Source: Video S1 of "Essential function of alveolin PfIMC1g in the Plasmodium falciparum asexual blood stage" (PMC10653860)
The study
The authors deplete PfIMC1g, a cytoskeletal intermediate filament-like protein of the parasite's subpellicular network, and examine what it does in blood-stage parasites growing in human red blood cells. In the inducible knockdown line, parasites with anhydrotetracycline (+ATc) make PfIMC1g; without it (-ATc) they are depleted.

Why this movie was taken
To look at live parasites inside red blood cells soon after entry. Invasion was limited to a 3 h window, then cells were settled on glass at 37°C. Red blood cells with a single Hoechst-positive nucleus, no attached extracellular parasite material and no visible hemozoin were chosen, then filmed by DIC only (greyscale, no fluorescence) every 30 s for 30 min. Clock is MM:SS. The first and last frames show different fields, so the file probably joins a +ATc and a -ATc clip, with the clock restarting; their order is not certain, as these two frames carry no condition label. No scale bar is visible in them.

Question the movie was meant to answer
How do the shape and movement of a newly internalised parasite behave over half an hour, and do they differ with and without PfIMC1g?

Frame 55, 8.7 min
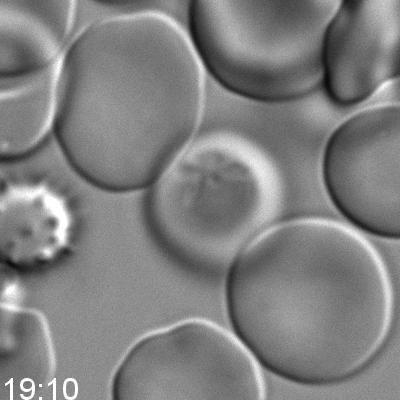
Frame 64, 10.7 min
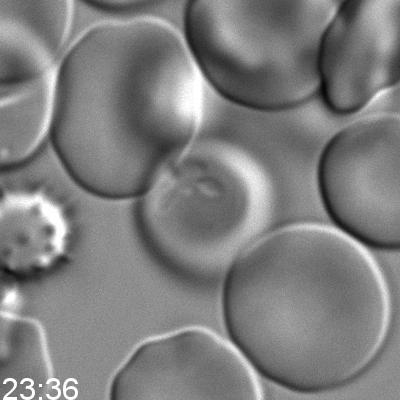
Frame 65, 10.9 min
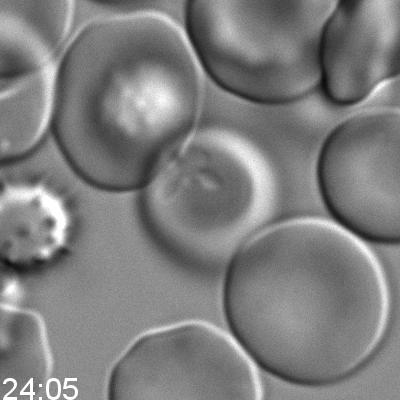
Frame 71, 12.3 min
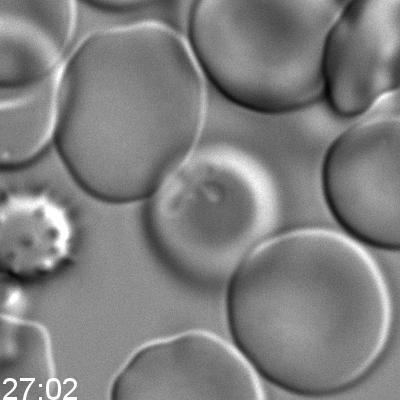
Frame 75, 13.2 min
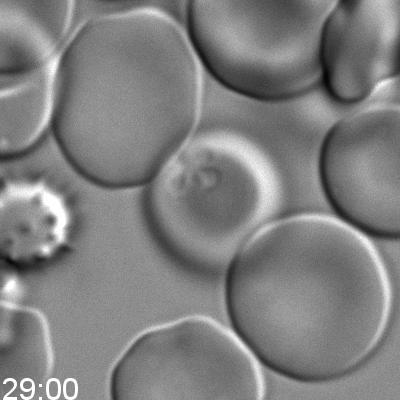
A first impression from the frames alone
A bulb of similar size recurs and may be the cell body, with arms as thin extensions. Seen: at 14:45 and 16:13 a short finger ends in a pale-centred bulb; a similar small oval with a pale centre is present at 22:07 and persists, tilting and rounding, to 29:30. When the broad arches span the dimple (12:47, 18:11), no such bulb is evident. Inference: the bulb may be one persistent compartment, perhaps holding the nucleus and most of the cytoplasm, that is carried on a stalk and repositioned, while the dark arms are thin sheets or processes. The parasite would then shuttle contents between a compact body and flat arms, not reshape uniformly.

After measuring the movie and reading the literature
The parasite's "bulb" is probably two arm tips
In one young malaria parasite changing shape inside a red blood cell, a pale bulb that seems to come and go is probably first the tip of one arm and later the shortened end of another, because two such pale tips can be seen at the same time.

What cannot be tested comes first: this is one PfIMC1g-sufficient parasite in a single DIC plane, with no DNA signal during filming. Nuclear content, volume and height of the "bulb" are therefore unknown.

The first reader saw a pale bulb at 14:45 and 16:13 and a similar oval from 22:07 to the end, and proposed one persistent cell body carried on a stalk. The pale structures are real, roughly ten times background noise. The late oval passes threshold in 20 of 21 frames from 56 to 76; it shortens and rounds while its bright area varies by 15%.

The firmest result against a unique bulb is simultaneity: in 3 of 7 frames from 56 to 62, two pale tips are present at once. The claimed absence of a bulb when arches span holds in the two frames quoted, but a bright tip lies beside a broad arch one step earlier in both cases, frames 41 and 52. Similar size is not diagnostic, because tips, oval and arches have the same dark-to-bright spacing of about 12-13 px.

Whether the early bulb and late oval are different limbs is probable, not proved. The oval forms where the right arch was, while a separate middle arm is visible in frames 50-54. But the middle arm swings sharply between 49 and 51, the frame-49 angle matches the late oval, and an automatic polar trace could not bridge the gap. I therefore hold the two-limb reading at about 75% and the moving single body at about 10%.

The cause of pale/dark switching is inferred to be local tilt or height. Whole-field defocus is unlikely, since a neighbour's edge sharpness stays steady and falls only in the blurred frame 40. One measurement went against a pure DIC-shadow account: the right oval's contrast axis differs from the right arch (p=0.008), so real rounding or thickening there is possible. Bulb area does not fall as other-arm area rises (rho +0.34, p=0.14), a weak test against shuttling.

The source paper's Fig. 5E places Hoechst at the upper-right rim of this cell before filming, and Fig. 6 shows wild-type parasites with DNA in one swollen limb or a central body. PMC12116788, the nearest paper I opened, already reports motile limbs from a central section, very thin connections, and a nucleus that fills one limb or spans several. What is left is a frame-by-frame description of one cell. Overall: known amoeboid limb behaviour.

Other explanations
A. One persistent cell body repositioned from middle to right between 16:13 and 20:00: about 10% (raised from 3% after the tracking check). For: matching angle in 49 and 56-62. Against: a second pale tip in 3 of 7 frames, and the separate right arch seen beside the middle arm in 50-54. Coexistence excludes uniqueness, not a body among several pale tips.
B. The late right oval holds the nucleus: about 25%, compatible with the best explanation. For: on the right-hand arm, the side of the Hoechst signal before filming; a U-ExM WT parasite has DNA filling one swollen limb. Against: the initial Hoechst signal lies at the rim by the arm bases, and is one earlier time point. Not testable here.
C. Contents shuttle between bulb and arms: about 5%. Predicted an inverse relation; measured +0.34, p=0.14, n=20 frames. Area is not volume, so this is weak evidence against.
D. Whole-field focus artefact: about 5%. Edge sharpness does not dip at those frames. A neighbour-cell principal component gave rho -0.02 with tip brightness but explains 23% of variance and was not validated.
E. Food vacuole or hemoglobin-filled cup as the pale centre of the late oval: about 10%, untested; can overlap with the best explanation.
Rivals B and E are not exclusive, so the figures do not sum to 100%.

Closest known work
Nearest, opened: PMC12116788 (EMBO Rep 2025). Same: P. falciparum amoeboid forms with multiple motile limbs joined to a central section; round/amoeboid interconversion; connections that can be under 100 nm; nucleus filling one limb or spanning several. Differs: SBF-SEM and live staining in many parasites, versus one DIC cell here. Left as new: only the frame-by-frame description of two limb tips in one cell, which adds no mechanism.
PMC10653860 (source, opened): same cell and U-ExM; does not describe the bulb.
PMC10727503 (U-ExM atlas, opened): ameboid shape seen with aldolase, "consistent with" Gruring 2011; aldolase-free areas taken as food vacuole. No bulb tracking in the passage read.
PMC11189555 found by search, not opened. Gruring 2011, Gilson and Crabb 2009, Sakaguchi 2016 and Bannister 2004 known only as cited in PMC12116788.

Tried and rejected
Polar trace about the hub (r 12-30 px) to follow arms automatically: failed to link 49 to 52, and its radius stops short of the left tip in 61-62. PCA focus measure: unvalidated, 23% variance. RBC edges to fix DIC shear: 162 and 89 deg, inconsistent, dropped. My first claim that tips and arches share one DIC axis: not kept for the right oval, which differs (p=0.008; values hand-grouped). Bulb/arm trade-off: no inverse relation. -ATc parasite as size-noise control: segmentation merged rim and interior and the crop cut its top edge, so no numbers used. Nucleus during filming, z-position and volume: cannot be run on this file.

